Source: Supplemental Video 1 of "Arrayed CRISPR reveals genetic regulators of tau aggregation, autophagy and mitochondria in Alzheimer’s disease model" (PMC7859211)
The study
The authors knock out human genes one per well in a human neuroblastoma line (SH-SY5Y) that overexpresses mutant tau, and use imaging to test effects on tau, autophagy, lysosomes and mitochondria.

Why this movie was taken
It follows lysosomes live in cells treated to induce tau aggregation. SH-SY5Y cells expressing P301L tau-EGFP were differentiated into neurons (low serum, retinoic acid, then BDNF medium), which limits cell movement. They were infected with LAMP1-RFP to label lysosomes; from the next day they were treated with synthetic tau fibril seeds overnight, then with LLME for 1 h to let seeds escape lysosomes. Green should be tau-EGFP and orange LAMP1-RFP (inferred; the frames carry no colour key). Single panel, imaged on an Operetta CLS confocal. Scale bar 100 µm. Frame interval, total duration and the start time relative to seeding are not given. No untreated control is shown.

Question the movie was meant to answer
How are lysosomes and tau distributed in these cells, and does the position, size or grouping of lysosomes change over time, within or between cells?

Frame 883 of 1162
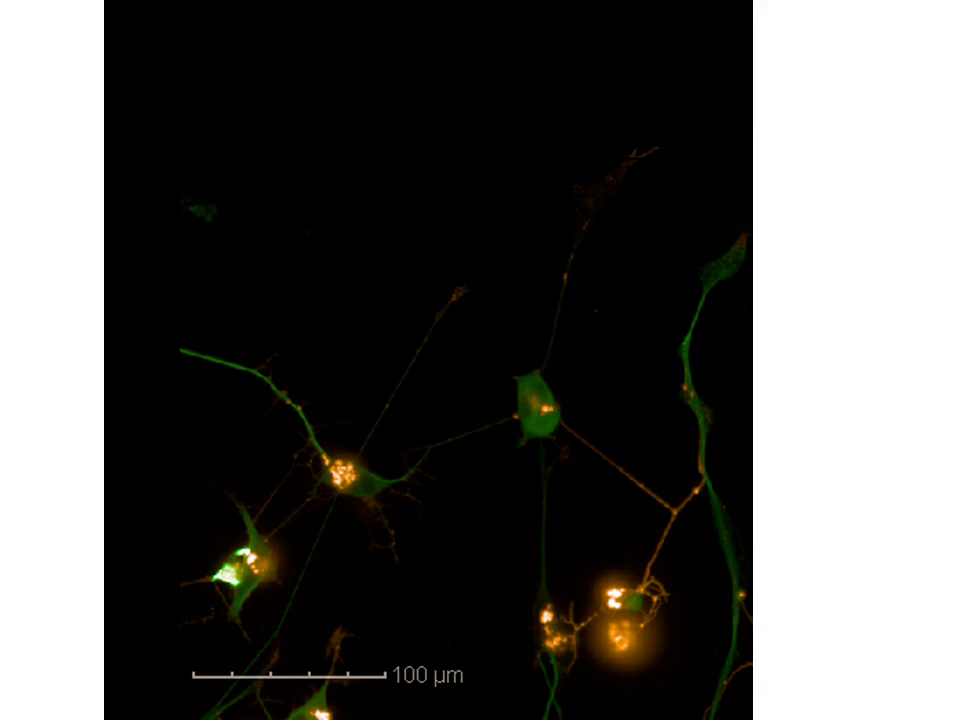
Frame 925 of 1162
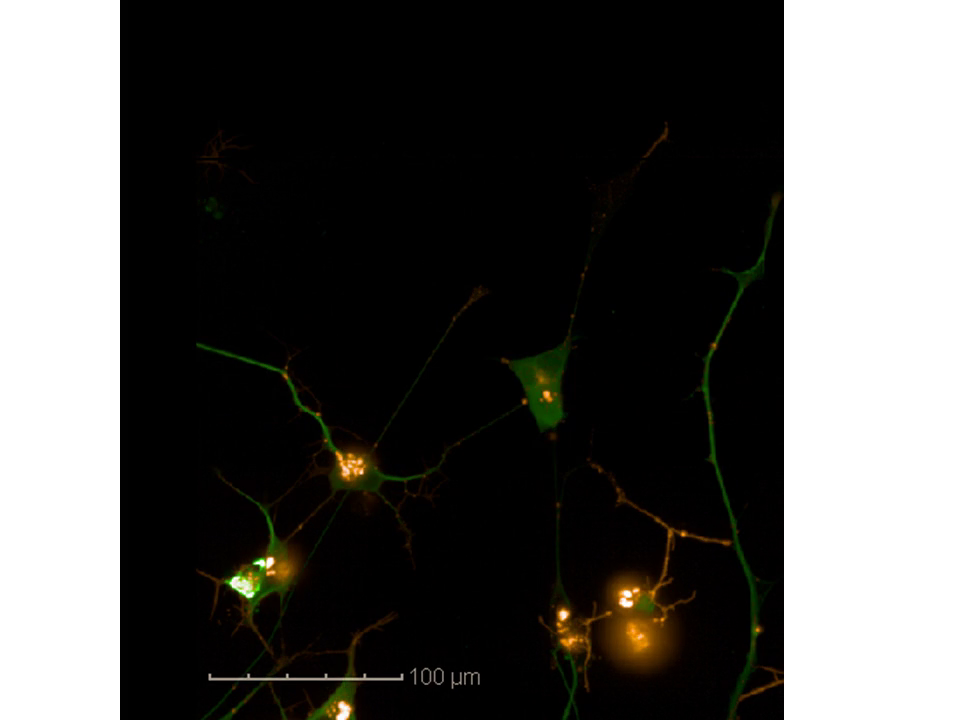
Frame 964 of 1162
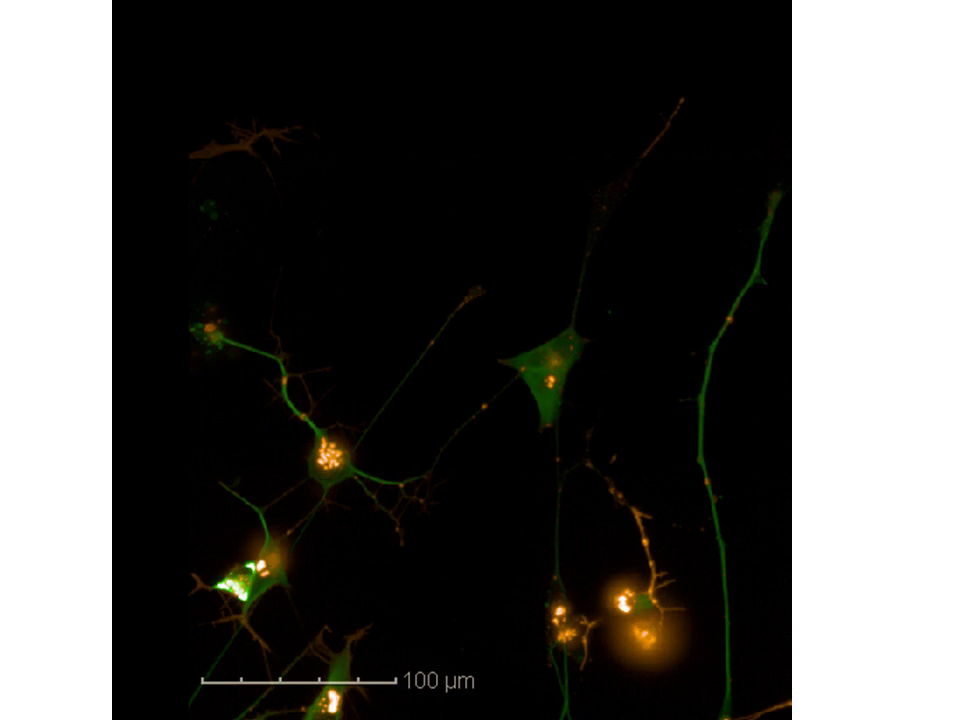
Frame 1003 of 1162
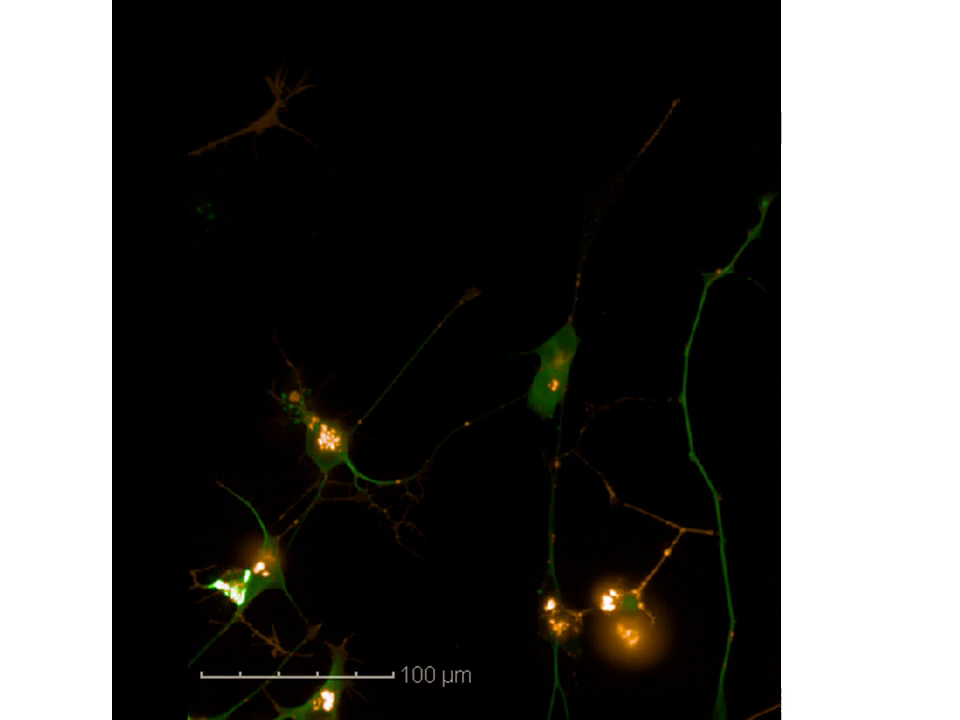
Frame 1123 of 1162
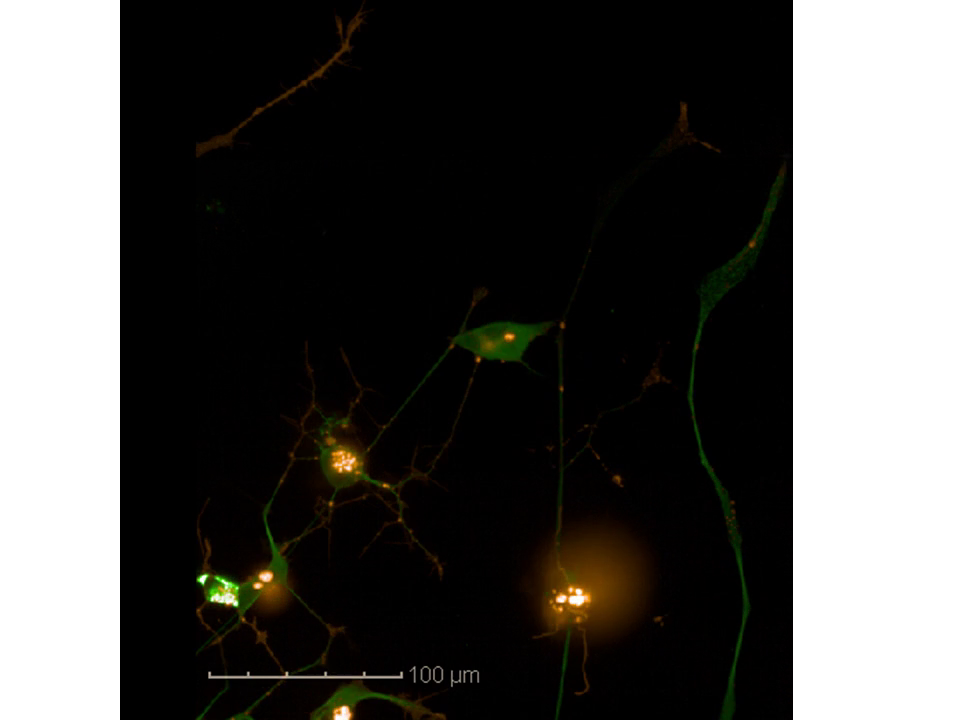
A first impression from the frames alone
A tau-punctate body is pulled onto the central cell and fades from view as that cell builds a dense spiky arbor. Frames: a small body with tau puncta reappears at the neurite's end at 964, lies against the central soma at 1003, and is hard to separate from that cell by 1123. It looks smaller than the tau-ringed cell before it left view, and fragments stayed at the old site. The central cell, which had few short protrusions, carries a dense LAMP1-labelled arbor by 1058. Inference: a remnant may be reeled in and then engulfed or nibbled, which would be a route for taking up tau. The arbor could be a contact response or a coincidence, since some spikes precede full contact. Identity across the gap is unproven.

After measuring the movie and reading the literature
Nerve cell reels in a tau-speckled cell fragment
In one movie a nerve-like cell's shortening process brought a small tau-speckled, lysosome-containing fragment against its own cell body, where it stayed visible to the end instead of clearly being swallowed, and a second cell in the same field received a whole rounded cell along a process in a similar way.

What cannot be tested comes first: the movie has no depth, viability dye, donor tag or unseeded control, and the donor is out of view for four time points. Cause, identity and uptake are therefore open. There are about 29 true time points, each held for 40 file frames.

One tau-speckled body, in one cell, is brought to a soma. Before that, a cell edged with tau puncta sits still at the left with steady tau. The central cell's neurite grows up to another, moving cell at 663 and lies over the ringed cell by 703-743. The ringed cell shifts, leaves the field and leaves a footprint. At 983 the neurite returns carrying a body with tau puncta and a LAMP1 granule; one time point later the granule has jumped about 41-43 um and the neurite is gone. It then stays 9-10 um from the central lysosome cluster. It holds about a tenth of the ringed cell's tau, and nearby debris or the upper cell could have contributed.

Re-checking found a second event: a rounded LAMP1-bright cell at the end of a thin process moves from about 204 to 15 um from the lower cell over 103-263 and stays beside it. It shows no tau puncta, and which cell pulls is unknown. So arrival along a process occurs twice in this field, and visible persistence is 2 of 2.

Two parts of the first reading are corrected. The body does not vanish: 4-6 tau peaks and a constant granule remain at the end. Summed tau does fall 32-48% in nine mask settings, which counts towards uptake, but one looser mask showed no fall and abandoned footprint puncta also dim. The spiky arbor is real but begins before the body arrives (29-46 um at 623-743, 123-153 um at 863-983, then about 251 um). The second recipient grows none on its free side, so arbor with arrival is 1 of 2. Remodelling as the neurite withdraws fits better; the late second rise keeps contact possible.

The paper uses the video for lysosome coalescence 'between cells'; the text passages, Figs. 3 and 4 and the supplement examined do not describe this. The nearest opened paper has a corpse tied to a neuron's axon that later meets its soma, and astrocytes gathering corpses. What remains new is a single neuron-like cell retrieving a tau-bearing remnant and persisting. Donor-tagged co-culture with z-stacks and a wider field would decide on uptake.

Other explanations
(1) Engulfment or nibbling with tau uptake, about 10%. For: puncta lie 9-10 um from the soma lysosome cluster inside a basket of LAMP1 processes, and summed tau falls 32-48%. Against: 4-6 peaks and a constant granule remain after four time points; footprint puncta dim without being eaten; the second towed body also stays separate. A flattened image cannot exclude it.
(2) A different donor, about 25%: debris beside the ringed cell (LAMP1 30 um2, tau sum 2.1k), touched at 663 and gone from its place at 703, or part of the upper cell. Debris alone has too little tau and a dimmer peak (R max 76 against 144).
(3) The neurite's own degenerating tip or retraction bulb, about 10%. For: it sits at the neurite end. Against: this growth cone was not punctate before contact.
(4) The attached cell crawls or rolls in by itself, about 10% for the tau body, higher for the rounded cell, which later sits beside the lower-right cell (743-1023) and returns.
(5) Arbor induced by contact, about 15%. For: 114-153 to 251 um around arrival. Against: growth began before soma contact, partly on the far side; the second recipient shows none: thin processes on its free side were 36-43 um at 23-103 and 0-23 um at 143-663; the lower-right cell has 311, 240 and 194 um without such a body seen on it. Contact through the neurite from 703 could still be a trigger.
(6) Display artefact: rejected, since body and arbor persist over distinct time points.

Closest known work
Nearest, opened in passages: PMC3312890. In time-lapse of injured mouse neural cultures a corpse is initially connected to a healthy neuron's axon and later contacts its soma, after which the neuron dies (Fig. 4A; 21 of 26 contacted neurons died); astrocyte processes adhere to corpses and gather them to the cell body before engulfing them (Fig. 3). Same: a corpse held by a process and later at the soma; gathering by processes. Left as new here: the process belongs to a neuron-like cell, the cargo carries tau puncta, and the recipient is still there at the end (1 case). Different: no engulfment shown, donor death not shown.
PMC6161320 (opened in passages): living neurons with tau inclusions expose phosphatidylserine and are phagocytosed by microglia; other eater, uptake shown.
PMC7721367 (opened in passages): contact-dependent transfer of tau aggregates between neuronal cells; puncta, not a towed fragment.
PMC9336677 (abstract only): review of nanotube transfer of tau.
PMC3705140 and PMC3911915 (abstracts only): growth-cone collapse with neurite retraction; outgrowth of some branches while others withdraw.

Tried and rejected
'Fade from view' was tested with ten mask and weight settings: dimming, no disappearance. The 1143 body value of a check used a wrong position and was corrected in checks. Ringed-cell areas of a check included the white margin; edge-registered values are used. The 623 point was misregistered in a check and remeasured in a check. A check returned no output, and the first halo tracking in a check locked onto the white margin; both were redone. In a check the automatic recipient position is unreliable after 663 (it jumps to the lower-right cell), so later distances are not used. Arbor lengths are approximate: crossing processes of other cells are included. Neurites that shortened without a load were not counted, so no rate is given. Contact-induced arbor: came out 1 of 2 and early, so demoted. Ten literature searches found no neuron towing a tau-bearing corpse; a limited search, not proof of absence.

